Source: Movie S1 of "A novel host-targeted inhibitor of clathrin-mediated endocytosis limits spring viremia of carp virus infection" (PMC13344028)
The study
The authors test whether cryptotanshinone (CPT), a plant-derived compound, affects infection by spring viremia of carp virus (SVCV), an enveloped fish rhabdovirus, in cultured EPC cells (a fathead minnow line) and in juvenile carp, and at which stage of infection any effect occurs.

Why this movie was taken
It is the vehicle control of a virion pre-incubation experiment. Purified SVCV was incubated with DMSO alone, without CPT, then put on live, untreated EPC cells; a companion movie uses CPT-incubated virus. Red: virus particles labelled with the lipophilic dye DiD (excited at 633 nm). Grey: apparently a transmitted-light view of the cells, which carry no fluorescent label mentioned for this movie. Single panel, confocal microscope, 25°C. The methods give one image every 3 s for up to 10 min; the file has 35 frames with no printed clock, so its exact time span is unsure. No scale bar is visible. The pre-incubation time for this movie is not stated.

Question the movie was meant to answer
Where are the labelled virus particles relative to the cell, and how, if at all, do their positions change over time?

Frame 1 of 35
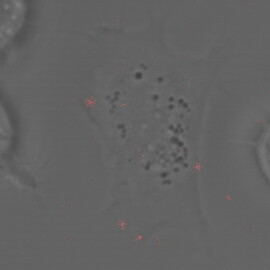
An EPC cell lies spread between its neighbours with SVCV already around it, and some particles seem to have reached its edge. SVCV is a bullet-shaped rhabdovirus wrapped in host-derived membrane, and DiD sits in that envelope. In rhabdoviruses generally, glycoprotein G binds the cell surface, the virion is taken up by endocytosis, and acid in the endosome triggers G to fuse the membranes and release the genome (PMC3280520). Virions are smaller than the resolution limit, so each DiD spot could be one particle or a clump, and DiD alone cannot show fusion or infectivity.

Here the virus met only DMSO, so the movie should show how untreated particles behave at the cell: drifting, held at the surface, or carried inward. The cell looks intact and thinly spread, with dark granules, probably lipid droplets or other vesicles, grouped in its central cytoplasm. Two clear DiD spots lie along its opposite lateral margins, where attachment is plausible. Others, some just as strong, lie near its lower end or beyond its flank, and a few faint signals overlap the granular cytoplasm. One of these is a short streak, possibly a particle moving during the scan. A single optical view cannot tell whether these are inside the cell or on its surface, so entry is still unproven.

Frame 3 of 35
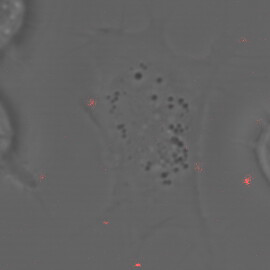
The SVCV particles now separate into two groups: some held at cells, others apparently free in the medium. The spots on the cell's two lateral margins keep their places through three successive images, as does a faint one beside the neighbouring cell. That is what binding would produce, probably through glycoprotein G, although sticking to the dish beside a cell would look similar.

Most other particles are replaced from one image to the next, and some appear as flattened dashes, as expected if they move while being scanned. A free particle of roughly virion size should diffuse several micrometres in 3 s, so drifting in and out of focus explains this turnover without active transport. The bright spot between the two cells shifts between images, but could be one particle or two.

The streak over the cytoplasm is gone, so it was probably passing over the cell. A faint signal at the rim of the granule cluster persists, but its depth is unknown. No inward movement from the margins is visible yet.

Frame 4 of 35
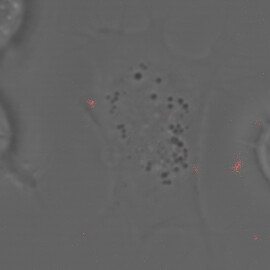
The SVCV held at the cell is still in place, while the virus in the medium keeps moving. The particle on the margin farther from the granule cluster has not moved. The one on the opposite margin, beside the cluster, shifts by less than its own blurred width, which fits a tethered particle jiggling on the membrane and is too small to count as inward transport. The faint signals at the granule rim and beside the neighbouring cell also persist. The rim signal lies on or just beside one dark granule, but neither has moved enough to show whether they are linked, so its depth remains open.

The bright DiD spot between the cells, if it is one object, has moved by somewhat more than its own width and looks smeared, so it is probably a free virion or small clump diffusing as it was scanned. One step toward the cell does not show attraction. The spot near the other neighbour's process has vanished, so it was only briefly there or left focus. New flecks over the cytoplasm are too faint to call entry.

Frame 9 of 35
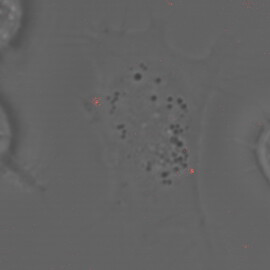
The two SVCV particles held at the cell's margins have both shifted toward its interior, the first sign of inward movement. The one farther from the granule cluster creeps inward over several images and ends about half its own width further in. The one beside the cluster mostly jiggles along the margin, then steps toward the granules in the latest image, so that shift still needs confirming. Because they move in opposite directions while the granules stay put, stage drift cannot explain it.

Surface-bound virus could be carried inward by actin flow beneath the membrane, or an endocytic vesicle could be hauling it. Near the creeping particle the dark cell edge has broken into a diffuse patch, so local membrane remodelling or retraction probably contributes. Entry remains unproven without depth.

The bright particle between the cells vanished within one image, as expected for free virus, and other spots in the medium come and go. The faint granule-rim signal remains near its place.

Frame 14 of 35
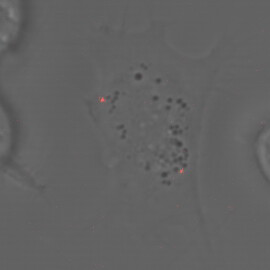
Both margin-held SVCV particles have now moved further into the cell's outline, which confirms the inward step seen earlier. The one beside the granule cluster crosses the gap to the granules over about three images, swings along their rim, then reverses while continuing slightly inward, ending among the lowest granules. This looks less like jiggling on a fixed tether. Motor-driven transport of a virus-containing endosome along microtubules could produce such reversals, but so could diffusion on the membrane above the granules.

The other particle moves inward mainly in the first two images, then slows beside the small peripheral granules. The cell edge has re-formed as a thin line outside it without following it inward, so edge retraction, suggested earlier, now explains less; actin-driven surface flow or early endocytosis remains plausible. Its signal tightens, probably because its depth relative to focus changed, though the direction is unknown.

The faint granule-rim signal stays put, while particles in the medium still turn over. Internalization is more plausible but unproven, and DiD cannot report fusion here.

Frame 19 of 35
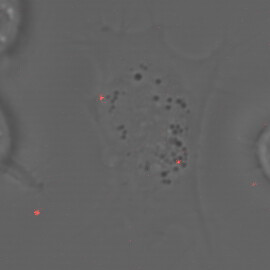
The two cell-associated SVCV particles now behave differently: one keeps moving within the granule cluster while the other stalls. The first leaves the lowest granules and moves back along the cluster rim for three images, its steps shrinking. It then steps inward between granules and holds there for the last two images. The granules barely move, so cell or stage drift did not carry it. Slow, directed steps with a pause would fit a virus-containing endosome on cytoskeletal tracks, slowed by crowded organelles, although a particle confined on the membrane above could trace a similar path.

The other particle drifts slightly outward and then partly back beside its small granules, so its earlier inward run has stopped. It may be held at the cell cortex, or between transport runs.

A bright signal beyond the neighbour's process appears, vanishes, returns and then sits far away, as expected of freely diffusing virus, if it is one particle. That contrast supports cell association of the two tracked particles, but without depth it does not prove entry.

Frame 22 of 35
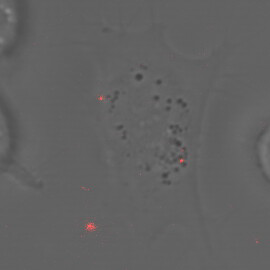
One SVCV particle held at the cell now creeps outward while the other stays put, and the virus around them keeps turning over. The particle among the granules does not go deeper. It moves back toward the near margin in three small, same-direction steps, about half its own width in total, while the granules shift much less. So the hold seen earlier was brief and inward transport has stopped. The shared direction hints at slow carriage, perhaps of an endosome or of virus on the membrane above, but three steps cannot exclude wandering between crowded organelles.

The particle on the opposite side stays beside its small granules with only slight jitter, as expected if the cortex or a surface receptor holds it. The cell margin outside it fades nearly from view, through thinning, retraction or a small focus change, and the particle does not follow. The faint granule-rim signal also persists.

In the medium, the bright particle near the neighbour's process disappears for two images. A broader, brighter signal then appears between the cells, possibly a virus clump or the same particle returning. Its sudden arrival fits free diffusion, not cell-driven movement. Entry remains unproven.

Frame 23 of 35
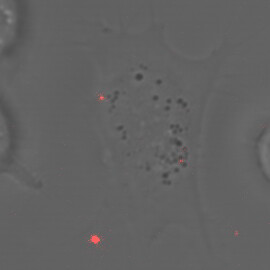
The SVCV held at the cell stays put, while the bright virus in the medium keeps moving. The particle among the granules has stopped creeping toward the near margin and keeps its place between the same granules. One still image cannot separate a pause in transport from an end to it. Its DiD signal is weaker, probably because it shifted slightly in depth or the signal fluctuated; one dimmer image is not evidence of fusion or dye loss. The particle on the opposite margin only jitters beside its small granules, and the faint granule-rim signal persists.

The broad signal between the cells, if the same object, moves about its own width, slightly away from the granular cytoplasm, and becomes brighter with a larger intense core but no narrower outline, as expected if it drifts further into focus. Its brightness and modest step suggest a virus clump, since larger objects diffuse more slowly than single virions. The short dash nearer the cell is gone, fitting free virus. Entry remains unproven.

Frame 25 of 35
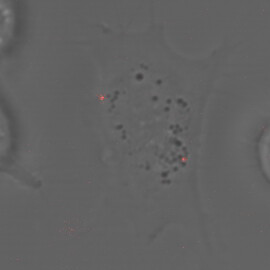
The SVCV particle among the granules is moving again rather than settled: over two images it shifts by about half its own width toward the near margin while the neighbouring granules barely move. Its DiD signal also recovers, so the earlier dimming was a depth shift or fluctuation, not dye loss. The hold noted at frame 23 was therefore only a pause. The new steps continue in the direction taken before that pause, so the particle is now working its way outward through the granules. Slow transport of an endosome would give such a path, and so would membrane flow carrying a surface-bound virion; confinement to one pocket fits less well. The particle on the opposite margin stays beside its small granules, as a tethered virion would. The faint granule-rim signal fades almost to background, so its persistence is no longer secure.

The probable virus clump between the cells first broadens and dims in place, then a still weaker haze lies farther from the cell. That fits a free clump drifting out of focus and then sideways; nothing suggests cell capture. A dash-like particle in the medium is gone by the next image. Entry remains unproven.

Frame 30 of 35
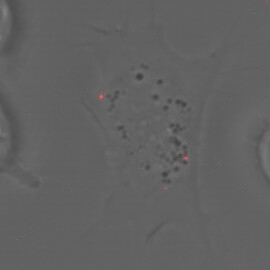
The cell keeps both SVCV particles within its outline while its edges remodel. The particle among the granules drifts outward to the cluster rim over the first two images, then nearly stops, with a net shift of about half its width. This continues the outward path begun after frame 19, which now totals roughly one to two granule widths in a nearly constant direction. That persistence suggests slow directed carriage away from the cell centre, in an endosome or on the membrane above, with the rim granules perhaps stalling it. The faint granule-rim signal returns slightly inside its old place, then weakens again.

On the opposite side, the thin margin that had faded reappears outside the other particle, in nearly its original place, and sharpens over the last three images. The cell's concave lower edge also darkens strongly. Actin-driven ruffling or re-spreading could thicken both, though a focus shift may contribute. The particle only jitters beside its small granules, so edge movement is not carrying it.

The clump between the cells is gone by the next image, and a large bright signal far from the cell lasts one image, as free virus would. A spot just beyond the lowest granules appears only now, so binding cannot be judged. Entry remains unproven.

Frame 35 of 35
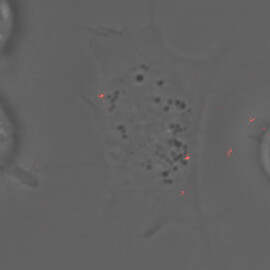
The cell ends the movie still holding both SVCV particles, with no further inward transport. The one at the granule cluster's rim edges slightly farther outward and then steps partly back, so its outward drift is slowing at the rim; the other stays beside its small granules. Their earlier inward shifts were therefore limited relocations: the first was followed by a slow, mostly one-way return toward the margin, the second by stable holding. Early endosomes or receptor-bound virus on the membrane could do either.

The thin margin outside the second particle becomes shorter and fainter while another edge appears farther along that side, and the lower edge stays dark. Continuing actin-driven ruffling is plausible, though a focus change may contribute, and the particle does not follow the margin.

The spot beyond the lowest granules vanishes by the next image, so it was not stably bound; similar brief spots appear near there in the last two images. Near the neighbouring cell, a bright DiD signal recurs in the last three images, but its first move exceeds its own width, so it is probably free or only loosely held. A fainter signal stays at that neighbour's rim. DMSO-treated virus thus shows lasting cell association and limited inward movement, but neither entry nor fusion is demonstrated.

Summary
SVCV is an enveloped rhabdovirus. In related viruses, glycoprotein G binds the cell, endocytosis follows and acid triggers fusion (PMC3280520); DiD here reports only where the labelled envelope is. The interval is uncertain: at 3 s per image, 35 frames span about 100 s.

From frame 1, DMSO-treated virus forms two populations. Particles in the medium are replaced between images, as free diffusion predicts. Two others stay with one EPC cell throughout, beginning at opposite margins. Both shift inward by frame 9 (about 24 s) and further by frame 14 (39 s). By frame 19 (54 s), one sits among the cytoplasmic granules and the other has stalled beside small peripheral granules. The first then creeps outward in mostly same-direction steps, reaching the granule rim by frame 30 (87 s) and slowing there through frame 35 (102 s); the second stays where it stalled. The granules barely move, so whole-cell drift does not explain these paths. Early endosomal transport fits, as does receptor-bound movement on the membrane.

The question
The movie answers this partly. It shows clearly where the particles lie in projection: some in the medium, others held at the cell. Frames 1, 9 and 19 show the two tracked particles moving from opposite margins into the cell's outline. Frames 25 and 35 show that this does not continue: one moves partly back outward among the granules, while the other stays near its small granules. Neither reaches the cell centre.

A single optical view cannot separate virus inside the cell from virus above or below it, and DiD does not report fusion here. The movie is also short: in a related virus, VSV, coated pits holding a virion lasted about 110 s on average (PMC2667253), so uptake could be unfinished. In the companion CPT movie, two particles remain throughout and only jitter in place, unlike the two here. That contrast suits an effect of CPT, but two particles in one field each are too few to establish it.

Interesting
1. The granule-side particle moves inward and then slowly outward for about 15 images, while the opposite one settles near the edge. One may ride in an endosome and the other stay bound at the cortex, or both may be on the surface. The paths are fairly certain, the cause is not. Tracking many particles in z-stacks with Rab5 and microtubule markers, with and without nocodazole, would test this.

2. The first particle lingers among dark granules. They could be lysosomes, lipid droplets or simply obstacles. The proximity is clear, but contact is uncertain. LysoTracker or a lipid-droplet dye, imaged in three dimensions, would identify them and show whether the virus shares a compartment.

3. The cell edge near the peripheral particle breaks up by frame 9, re-forms by frame 14, fades by frame 22 and returns in nearly the same place by frame 30, while the lower edge darkens; the particle does not follow. Ruffling may be independent of the virus. I am moderately sure the edge remodels, though focus contributes. Actin and membrane labels, with virus-free controls and actin inhibitors, would test a link.

